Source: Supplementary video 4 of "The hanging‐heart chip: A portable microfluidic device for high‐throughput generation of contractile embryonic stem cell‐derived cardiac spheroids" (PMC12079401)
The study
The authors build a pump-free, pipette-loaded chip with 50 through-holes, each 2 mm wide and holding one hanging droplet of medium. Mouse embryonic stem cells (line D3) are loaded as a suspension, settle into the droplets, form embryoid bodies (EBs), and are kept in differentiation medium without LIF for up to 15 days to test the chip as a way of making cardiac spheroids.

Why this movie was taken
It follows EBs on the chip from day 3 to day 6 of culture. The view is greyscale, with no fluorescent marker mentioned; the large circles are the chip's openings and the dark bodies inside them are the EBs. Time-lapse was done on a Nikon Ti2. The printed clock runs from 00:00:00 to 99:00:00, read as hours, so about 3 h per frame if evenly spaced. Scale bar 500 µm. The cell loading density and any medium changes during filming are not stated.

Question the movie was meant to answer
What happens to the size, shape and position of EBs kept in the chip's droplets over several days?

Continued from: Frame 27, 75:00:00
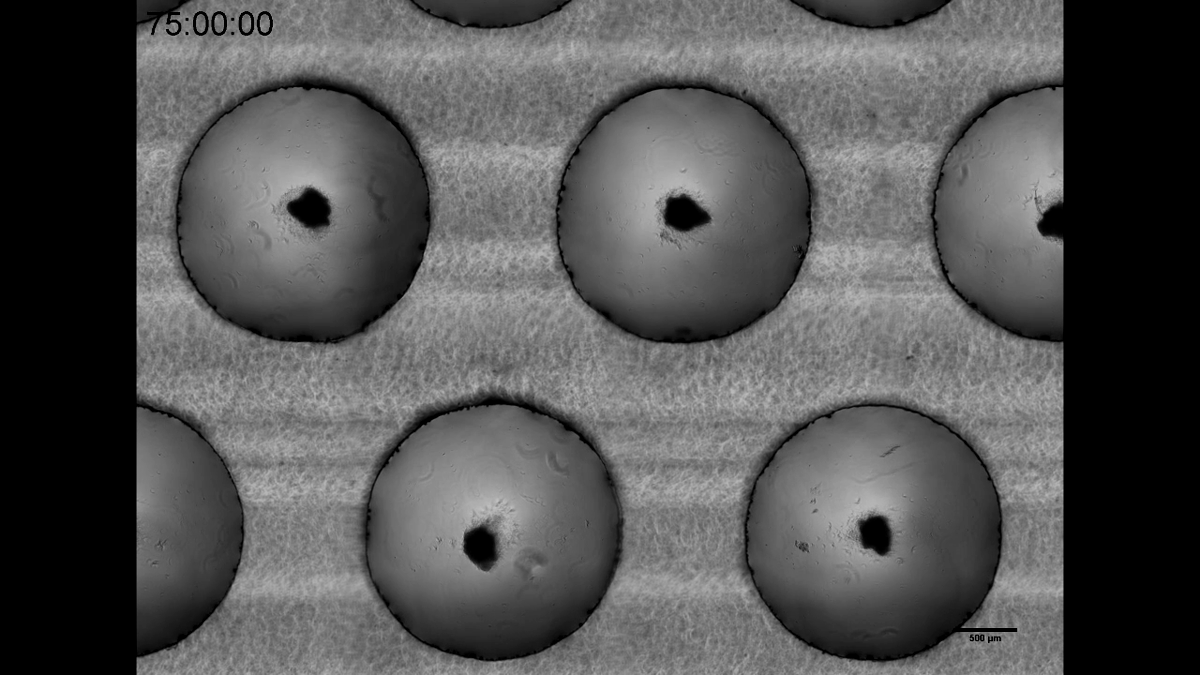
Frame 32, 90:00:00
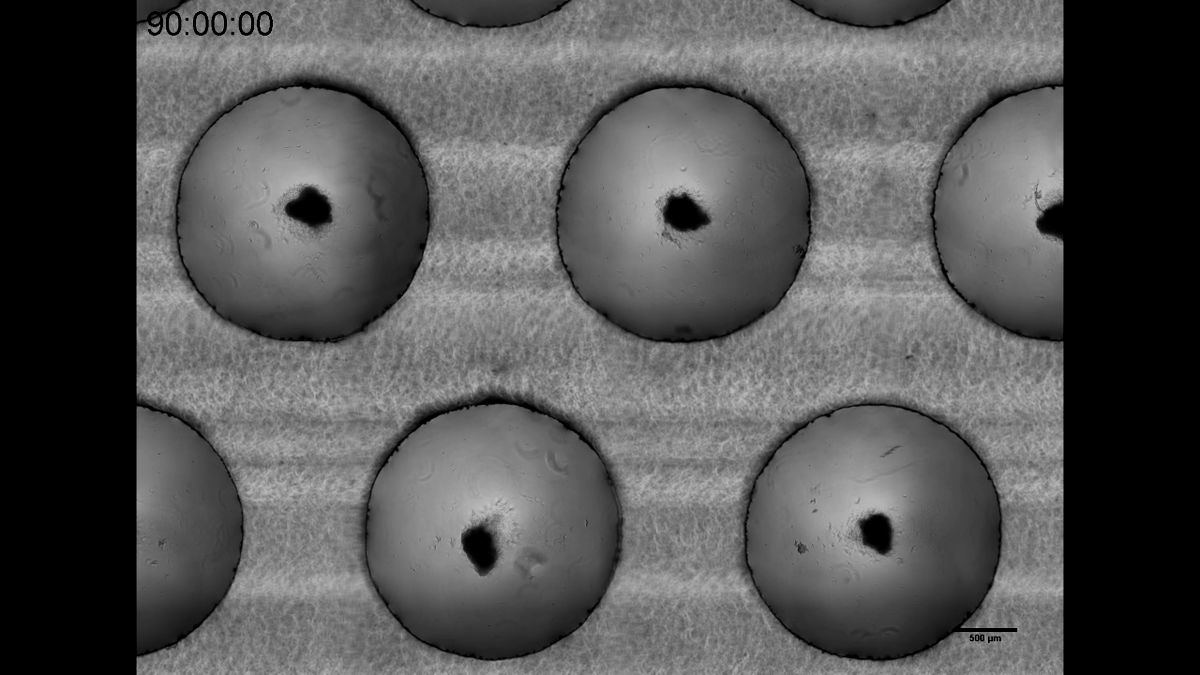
The EBs keep remodelling unevenly, and the off-centre EB now shows it most clearly. Its side away from the tuft extends into a blunt taper, mainly between about 78 and 81 h, and holds that form to 90 h, lengthening the body by roughly 30-40 µm. The opposite side and tuft stay where they were, which argues against the EB sliding. Three hours is short for division alone, so cell rearrangement or a slight roll probably contributes.

The left upper EB still has its point toward the granular material and becomes more lobed, reaching about 390 µm by 90 h. Its lasting asymmetry weakens the idea of a brief roll at 75 h, although a stable turn remains possible. The middle upper and right lower EBs change little.

Longer profiles suggest modest net growth, but without depth they cannot prove a volume gain. Every fully visible EB remains single and near its resting place; no loose clump visibly fuses with one.

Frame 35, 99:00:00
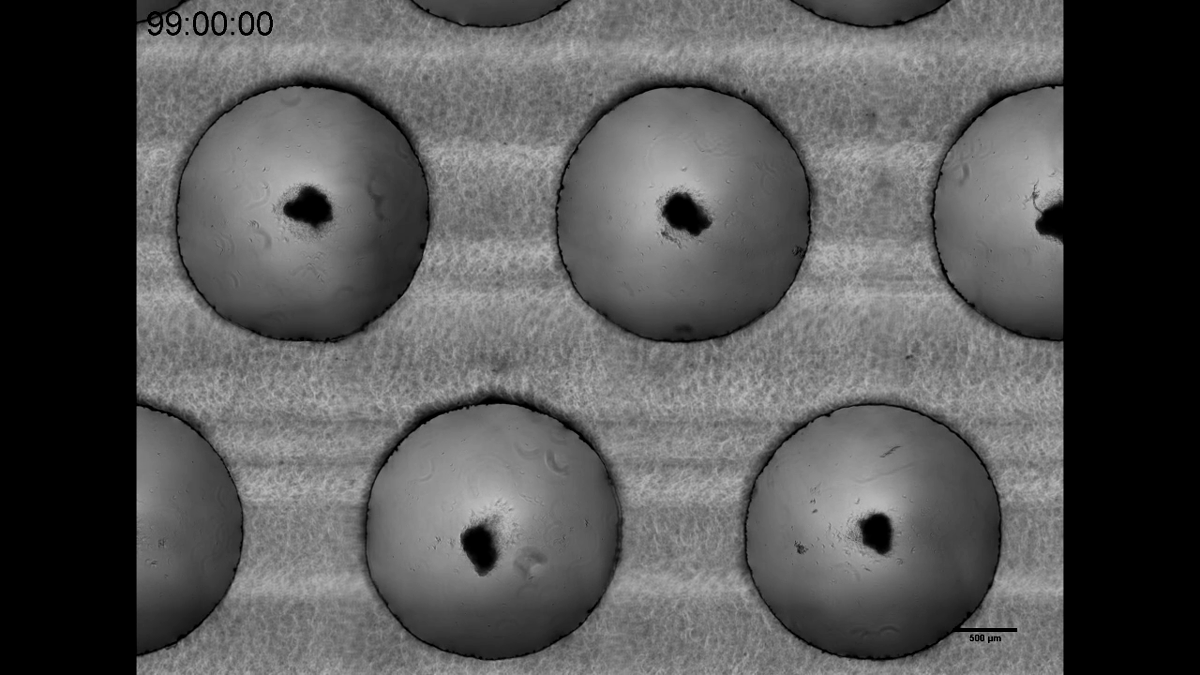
The EBs mostly hold the uneven forms they had reached, while the middle upper EB keeps remodelling its leading end. Its point broadens by 96 h into a blunt lobe with a shallow notch beside it, and this persists at 99 h with length near 400 µm. Local cell rearrangement or growth beside the tip probably widened it, though a slight roll remains possible. The left upper EB's lobe toward the granular material becomes a little more distinct; the two lower EBs barely change.

Over the whole movie, compact, nearly round EBs of about 275-295 µm have become irregular bodies roughly 330-400 µm long, each still single and close to its original resting place. Three of the four have become narrower across the short axis, by about 15-20 µm, so much of the lengthening is tissue reshaped rather than added; silhouette area rose by about 6-26%. Unrestrained division at published mouse ES rates would have raised diameter about two- to sixfold over 99 h, so outward growth was modest. Slower cycling, cell death or compaction could each limit it, and the early darkening shows that density or depth changed too. The irregular shapes are compatible with early tissue segregation, but without markers they show neither germ-layer nor cardiac identity, and no beating could be resolved at this frame interval.

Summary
Mouse embryonic stem cells have no surface to grip in a hanging droplet, so they settle near its lowest point and adhere into one embryoid body (EB). This had already happened when filming began at day 3: each fully visible droplet held one compact EB about 275-295 µm wide. Until about 42-50 h their outlines barely grew and stayed mostly round, with one mildly angular body. The inside was not static: over the first 27 h or so all four EBs became markedly more opaque, so they were probably thickening or packing more tightly. The middle upper EB also turned slowly by about 30 degrees without leaving its place. Roundness then failed droplet by droplet. An EB cut by the field edge tapered by 51 h, the middle upper EB bulged by 57 h, the right lower EB lengthened at 63-66 h, the left upper EB tapered at 72-75 h, and the off-centre EB, slightly pointed since 36-39 h, extended at 78-81 h. By 99 h they were irregular bodies about 330-400 µm long. Local growth or cell rearrangement probably outpaced the tension that rounds an aggregate, although rolling may contribute. None visibly split or fused.

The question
The movie answers this partly. Position is clear: from 0 to 99 h the fully visible EBs stay near their original resting places, two of them well off the middle of their openings from the start. They creep by tens of micrometres, even when the whole chip moves in the field. Shape is fairly clear: compact and nearly round at 0 and 27 h, mostly so at 42 h, and bulged, tapered or lobed at 72 and 99 h. Size is less certain. Diameter barely changes to 42 h. By 99 h the long axis has risen by roughly 13-32%, but the short axis has shrunk in three of the four EBs, so silhouette area rises only about 6-26%. Much of the change is therefore reshaping, with modest net growth at most. Depth is unseen, so volume is unknown. Only four EBs are fully visible, and viability, cell fate and beating cannot be judged.

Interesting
First, the EBs lose roundness mainly at staggered times, between about 51 and 81 h, and three narrow as they lengthen. This could be symmetry breaking as mesoderm forms: in mouse gastruloids, shapes fit convergent extension by cell crawling and differential adhesion [PMC10866519], and elongation can proceed despite near-complete growth arrest [PMC13756060]. Confidence is low, because uneven growth or rolling also fits. Brachyury and E-cadherin reporters with light-sheet imaging would test it.

Second, outward growth falls short of unrestrained division, which at published mouse ES doubling times of 13-34 h [PMC4715829] would raise diameter two- to sixfold in 99 h, yet the EBs darken while their outlines stay constant. I am confident of both observations but not of the cause: slower cycling, death, compaction or growth in depth. EdU and cleaved caspase-3 staining of sections, cell counts, side-view or light-sheet volumes, and oxygen measurement or refreshed medium would separate these.

Third, the left upper EB extends toward its granular material, while the off-centre EB extends away from its tuft. Loose material therefore does not consistently set the direction of outgrowth. Confidence is moderate, with few EBs. Viability dyes would show whether the material is living, and washing it away or adding labelled cells would test its influence.

